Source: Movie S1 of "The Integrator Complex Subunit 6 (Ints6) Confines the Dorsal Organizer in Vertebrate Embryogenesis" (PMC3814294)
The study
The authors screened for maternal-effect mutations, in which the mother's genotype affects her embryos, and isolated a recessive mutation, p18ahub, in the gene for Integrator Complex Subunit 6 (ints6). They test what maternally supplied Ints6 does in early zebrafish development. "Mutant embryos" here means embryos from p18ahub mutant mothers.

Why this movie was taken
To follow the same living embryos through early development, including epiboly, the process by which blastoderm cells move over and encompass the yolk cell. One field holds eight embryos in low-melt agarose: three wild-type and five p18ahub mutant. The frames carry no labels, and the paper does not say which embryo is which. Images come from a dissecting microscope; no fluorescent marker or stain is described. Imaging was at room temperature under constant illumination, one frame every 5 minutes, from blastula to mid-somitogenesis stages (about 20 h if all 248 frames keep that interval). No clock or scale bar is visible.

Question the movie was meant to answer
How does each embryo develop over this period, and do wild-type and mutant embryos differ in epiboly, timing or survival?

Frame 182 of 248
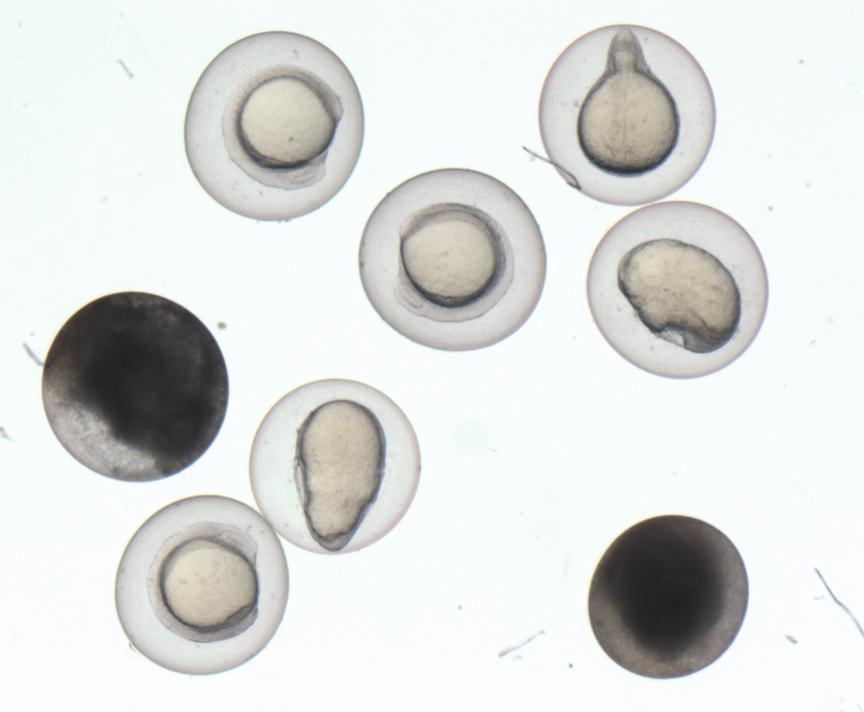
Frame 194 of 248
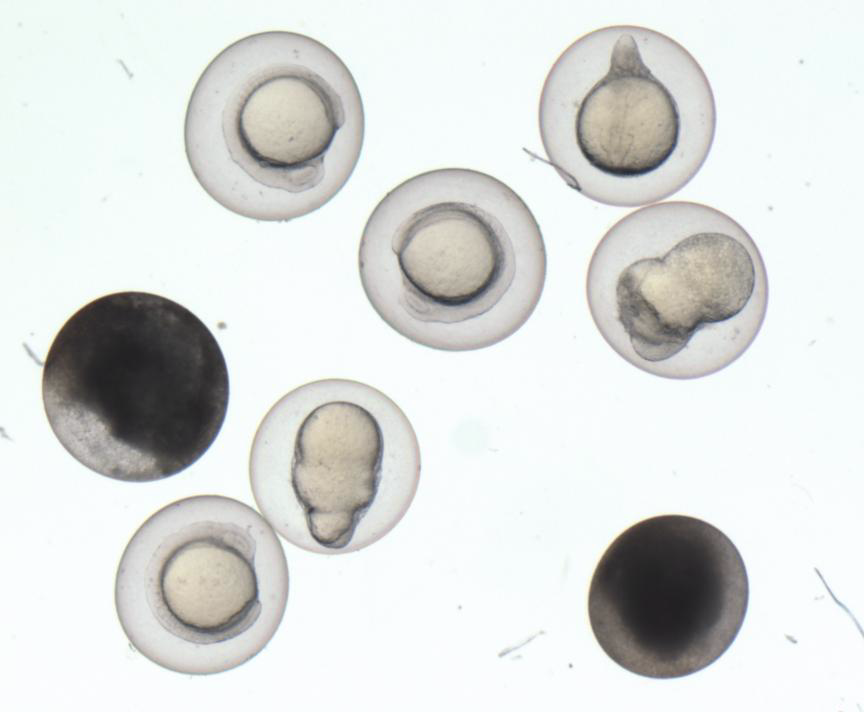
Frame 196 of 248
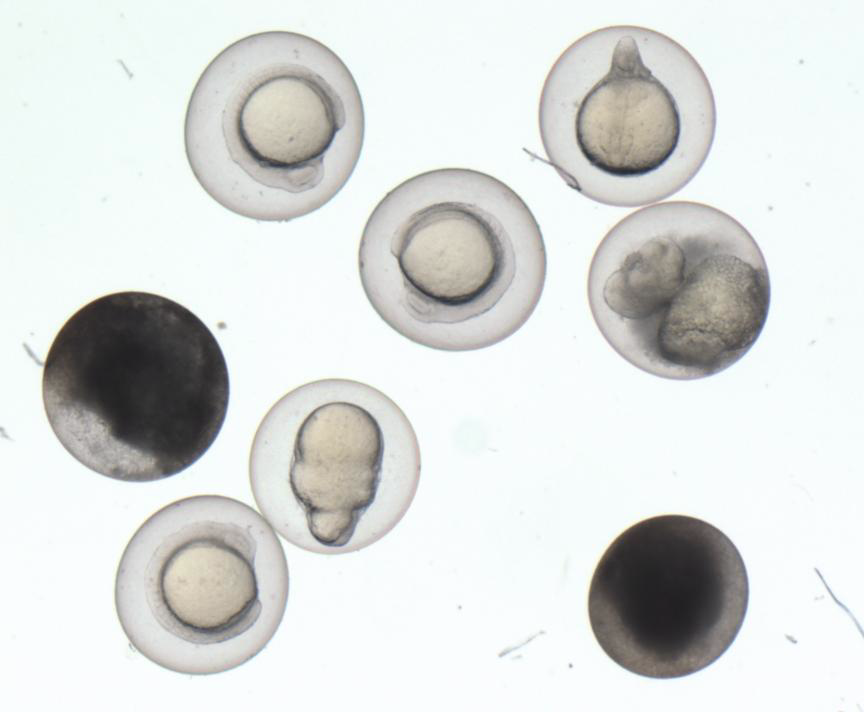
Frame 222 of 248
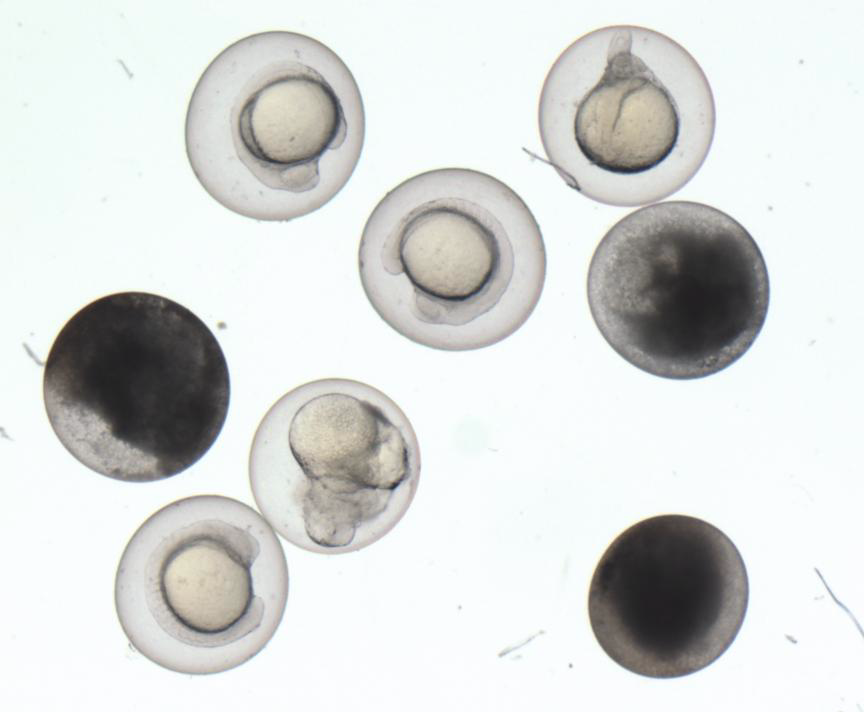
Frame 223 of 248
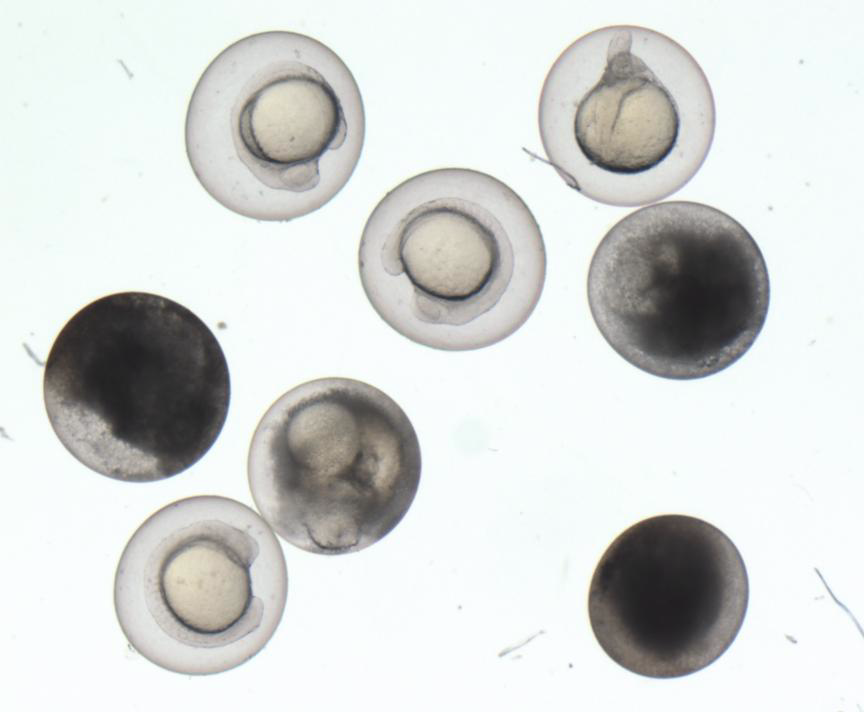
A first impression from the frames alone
Separate constrictions form one after another, the later one closer to the animal pole. Seen: around frame 170 a transverse band lies in the tapering vegetal third. By frames 182-191 a second band appears nearer the animal pole while the first pinches off a terminal bulb. By frames 205-219 the second is the sharp crease that separates the yolk globe. Inference: one contractile epiboly margin closing at the vegetal pole should give one ring, so two rings in sequence need another explanation. Candidates are expanded paraxial tissue encircling the yolk, several contractile cortical bands, or buckling of a sheet under hoop tension. The notes describe both constrictions but not this order as a test of mechanism.

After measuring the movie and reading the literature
A dying mutant embryo pinches itself twice
In one mutant fish embryo whose yolk already looked covered by cells, the yolk was squeezed near its tail end and then sharply at a second level nearer the head end, shortly before the embryo burst; the cause is not known.

What cannot be tested comes first: the movie has no tissue or contractility marker, the embryo's genotype is inferred, and two-level pinching was seen in one embryo of eight here and in none of five scorable mutants in Movie S2.

The observation itself is real. A faint band appears at about 66% of the axis from frame 168. A crease at about 74% deepens from about frame 182 and pinches off a terminal bulb by frames 196-200. A separate line at about 43% rises above this embryo's noise at frame 176, clears the strictest control level near frame 184, and becomes a strong crease at frames 203-218, just before rupture. The detector never exceeded 3.6 grey levels in four other embryos; here it reached 45.

Two details need narrowing. Both constrictions are faintly under way within 8-16 frames of each other, so the order is one of sharpening. And the first band is not shown to be the same line as the crease 13 pixels away; I think they are probably one constriction.

The useful extra fact concerns the margin. Following the blastoderm edge shows tissue covering the lower pole by about frame 140, some 30 frames before any band, and a cap thickening there. Unless a tiny yolk plug is hidden, neither ring is the epiboly margin. The pale late lobe is therefore animal, unlike the exposed vegetal yolk in Movie S2. A thin outer layer bridges the indentation at frames 176-192.

The best explanation is ordinary in kind: dorsalized tissue tightening on the yolk. Expanded somites are said to constrict and burst the yolk in swirl and somitabun; betty boop has one ring, at the margin. Two results weaken it. The layer over the animal pole thins from 5-7 to 2-3 pixels as the second waist appears, which suits a sheet pulling away from that pole. And mutants form several separate notochord pieces, not documented rings (Figure 5H). I therefore lowered it to about 50% and raised tissue retraction to 30%.

The paper pictures the end state. Figure 7H shows two uninjected mutants at 1 dpf with yolks pinched into several lobes. This makes pinching less of an oddity, and also less new. The text read does not describe the sequence. What is left as new is the level and order of two waists in a single living embryo: a modest variant of a known failure.

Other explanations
1. A tissue edge detaches and retracts, as the paper describes for Movie S2 (about 30%, and it may act together with the best explanation). For: the late animal-side crease bounds a pale clear lobe like Movie S2's; the outer layer lifts; the animal-pole layer thins when this line appears. Against it being the same event: here the pale lobe is animal and the crease moves vegetalward, y 461 to 475, while in Movie S2 the creases move towards the animal pole.
2. Passive folding of a sheet or failing yolk cortex (about 15%). For: one embryo, shortly before rupture. Against: both rings lie nearly perpendicular to the axis and tighten over 1-2 h.
3. The epiboly margin is one of the rings, as in betty boop (under 5%). Against: the margin is followed to the lower pole about 30 frames before the first band. A hidden small yolk plug is not excluded.
4. One oblique ring seen as two walls, or rotation (under 3% for the two main waists, which notch the outline at different heights and coexist for about 30 frames). Likely for the 495 band and 508 crease.
5. Animal band there from the start: not seen at frames 140-160 above contrast 1.24.

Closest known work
PMC3907431 (opened), nearest: its introduction says that in the most severe swirl/bmp2b and somitabun/smad5 zebrafish, anterior somites expand, constrict the yolk and make it burst. Same: dorsalization, constriction, rupture. Left as new: two separate levels, and the vegetal one sharpening first, in one embryo. The older papers it cites could not be opened.
PMC2652113 (opened; betty boop): one ring at the margin at 50% epiboly, then burst; earlier, and at the margin.
PMC3814294 (source, opened): lysis and retraction in text, lobed yolks in Figure 7H.
Seven searches found no report of two successive yolk constrictions; only titles and abstracts of open papers are searched.

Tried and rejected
Outer-silhouette notches: missed the upper waist, which the outer layer bridges, and leaked into the chorion at frames 188-195. The vegetal-line onset in a check is invalid before frame 168 because the yolk's lower edge lay in the window. First control windows misplaced, redone. Cap value at frame 215 in a check is an error (it picked the crease). Reversed polarity considered because of the pale lobe, rejected by following the margin. Duplicate frames: none. The detector alone cannot tell a crease from debris or a tissue edge, so images decided.

